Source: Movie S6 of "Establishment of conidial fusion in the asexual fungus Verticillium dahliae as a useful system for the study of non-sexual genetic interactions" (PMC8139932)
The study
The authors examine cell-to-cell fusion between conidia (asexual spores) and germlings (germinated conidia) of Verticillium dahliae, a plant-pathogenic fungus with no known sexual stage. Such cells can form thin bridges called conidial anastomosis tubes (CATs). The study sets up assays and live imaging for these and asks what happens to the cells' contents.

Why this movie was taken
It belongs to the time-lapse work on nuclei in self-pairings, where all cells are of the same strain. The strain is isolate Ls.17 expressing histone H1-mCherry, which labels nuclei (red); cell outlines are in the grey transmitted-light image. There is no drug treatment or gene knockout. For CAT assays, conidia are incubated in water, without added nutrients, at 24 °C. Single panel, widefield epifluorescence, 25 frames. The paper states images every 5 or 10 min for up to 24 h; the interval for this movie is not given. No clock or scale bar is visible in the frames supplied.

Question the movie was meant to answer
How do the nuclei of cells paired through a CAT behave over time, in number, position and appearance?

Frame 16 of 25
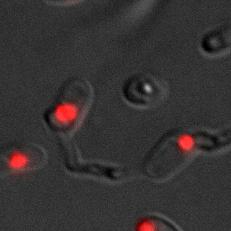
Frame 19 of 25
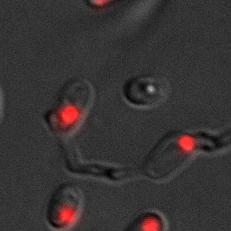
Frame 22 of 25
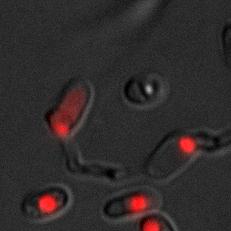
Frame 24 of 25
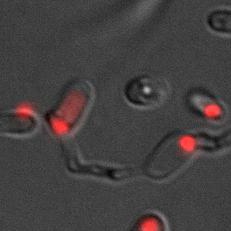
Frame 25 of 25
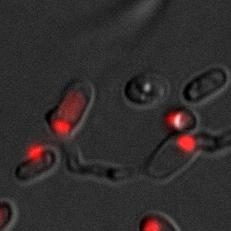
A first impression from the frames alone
Breakdown looks two-step: haze outside the clear space, then abrupt filling of a bounded compartment. Seen: in frames 19-21 faint H1 signal builds only on the bulge and tube side, and the clear far end stays dark behind a sharp edge. Within one interval (21 to 22) the far space fills evenly. The pool then keeps straight sides, leaves the far pole clear, and stays about equally bright to frame 25. Inference: histone may leak first into the cytoplasm and be captured by a vacuole later, or a whole nucleus may be taken up suddenly and dissolve. A third reading is that the pool is one grossly swollen nucleus rather than a vacuole. Known: autophagy genes affect the loss of extra nuclei in this species, but the order of leakage and uptake would be informative.

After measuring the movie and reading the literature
Surplus nucleus dissolves suddenly into a bounded pool
In two of two fused fungal spores seen losing a nucleus, the tagged nuclear protein spread abruptly into a bounded compartment and stayed there; a faint glow just before this, seen in one of the two, can be explained by the other nucleus sliding slightly aside and out of focus.

Two genetically identical nuclei share the upper conidium from frame 4, one having arrived through the bridge. The claim is that one is lost in two steps: a haze outside the clear space, then sudden filling of a bounded compartment.

The evidence does not establish the first step. The haze is in the pixels: from frame 18 to 19 the signal outside the nuclei on the base side nearly doubles (7037±642 to 12982±635) and holds to frame 21, while the far side falls by a third. The partner cell's nucleus does not change. But it occurs in one of two breakdown events; movie S7 has none. It is a step, not a build-up. A fit with two nuclei, one softer and displaced toward the base, removes the excess, whereas two in-focus nuclei do not. The surviving nucleus is further toward the base in the next frame, so a simple slide out of focus is the likelier cause. Against this, the nuclear blob keeps a two-nucleus area, the haze is bowl-shaped, and the fitted softening is modest. A small leak is therefore not excluded; only a z-stack would settle it.

The second step is seen in two of two events. Between frames 21 and 22 the pair becomes one nucleus plus a pool over most of the conidium, and the transmitted-light line that had bounded the clear far space disappears. The pool keeps its area (576-622 px) and brightness (55-59) to the end, with the far pole clear. Its first fill is graded along the cell and later flatter. Total red does not drop, so tagged histone is spread out and not visibly destroyed. S7, with a green tag, fills and persists in the same way. S2, S3 and S4 show no breakdown onset in the frames viewed.

The mechanism is untested here because nothing marks the vacuole. The best reading is whole-nucleus autophagy ending in release into it. In Aspergillus oryzae the ring around an engulfed nucleus vanishes and histone then disperses through the vacuole. In this Verticillium strain Atg8 rings surround doomed nuclei and autophagy mutants keep extra ones. Persistent green signal in S7 is awkward for an acidic lumen. A swollen nucleus is unlikely on size.

The source paper reports the degradation and prints both pools in Fig. 4c, but not frames 19-21 or any order of steps. What is left as new is small: two measured bounded pools, and one ambiguous haze.

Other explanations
1. Haze is a displaced, defocused nucleus (about 70%, haze only). For: fit removes the excess; far halo falls as base halo rises; survivor is at the base next frame; loose conidia give similar halos. Against: blob area stays 309-334 px, as for two nuclei, and the haze is bowl-shaped; the softer body is only modestly softer than before (3.8-4.1 against 3.1-3.6), and frame 22's survivor is still 3.4.

2. Leak into cytoplasm, later captured by the vacuole (about 7% as a full account). For: order of events in 1 of 2; haze absent from the clear space. Against: haze about 11% and flat over 19-21; fill in one step; absent in S7; A. oryzae authors argued against cytoplasmic dispersal first.

3. Swollen nucleus (about 8%). For: bounded pool, signal conserved. Against: about 600 px against 146-202 px for one nucleus in frames 1-3, within one interval.

4. Shrunken cytoplasm or dying protoplast (about 10% for S7, under 5% for S6). For: clear ends around the S7 pool, which shrinks slightly (985 to 939 px). Against in S6: an intact nucleus lies outside the pool.

5. Display, whole-field focus or compression artefact (under 5% for the fill, about 10% for the haze). Against: lower nucleus unchanged; fill lasts four frames and repeats.

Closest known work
Nearest: PMC3004950 (opened), Aspergillus oryzae. Same: a whole nucleus, then abrupt dispersal of tagged histone through a bounded vacuole, with Atg8 ring disappearance timed. Differs: hyphal basal cells, not fused spores; the vacuole is identified there and not here.

PMC8385987 (opened; figures not viewed): same group and strain. Same: one nucleus degraded after fusion. Adds whole-nucleus Atg8 rings, small autophagosomes on parts of the chromatin, and mutants that keep extra nuclei. No early haze in passages read.

PMC3308974 (opened): Magnaporthe conidial nuclei (H1-RFP) lost by macroautophagy.

PMC6095493 (opened): H1 can move between nuclei in a shared compartment in A. nidulans, so a free H1 pool need not mean breakdown.

PMC11335778 (not opened; abstract opening): whole-nucleus autophagic bodies in A. oryzae mutants.

Corral-Ramos 2015 (Fusarium): cited by the source, not found in searches.

Left as new: only the persistence and bounded shape of the pool measured in 2 cells, and an unproved haze in 1 of 2.

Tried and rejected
Whole-field focus or display change: rejected by the unchanged lower nucleus. Gradual build-up over 19-21: rejected, it is a step and then flat. Both nuclei in focus: does not explain the haze. One nucleus softer and displaced: does explain it, so the leak reading was lowered. Fits for frames 22-25 are poor because the pool is not disc-shaped and were not used for pool claims. Leakage into the tube or partner cell: none detected (tube mean at most 3.7, lower lumen near 0). Perfectly even first fill: not so in 22-23. Early haze in S7: halo 1.1-3.5 and 3.7-7.0 over frames 1-4, no steady rise. S4 tube as a further pool: dim signal present from frame 1, sum falls 23.1k to 10.6k with dips, no onset to test. S2: no breakdown seen. Nuclear intensity budget: unreliable because of saturation; S7 total dips from 47.6k to 32.4k before the fill, then 38-40k, so conservation is only approximate there.

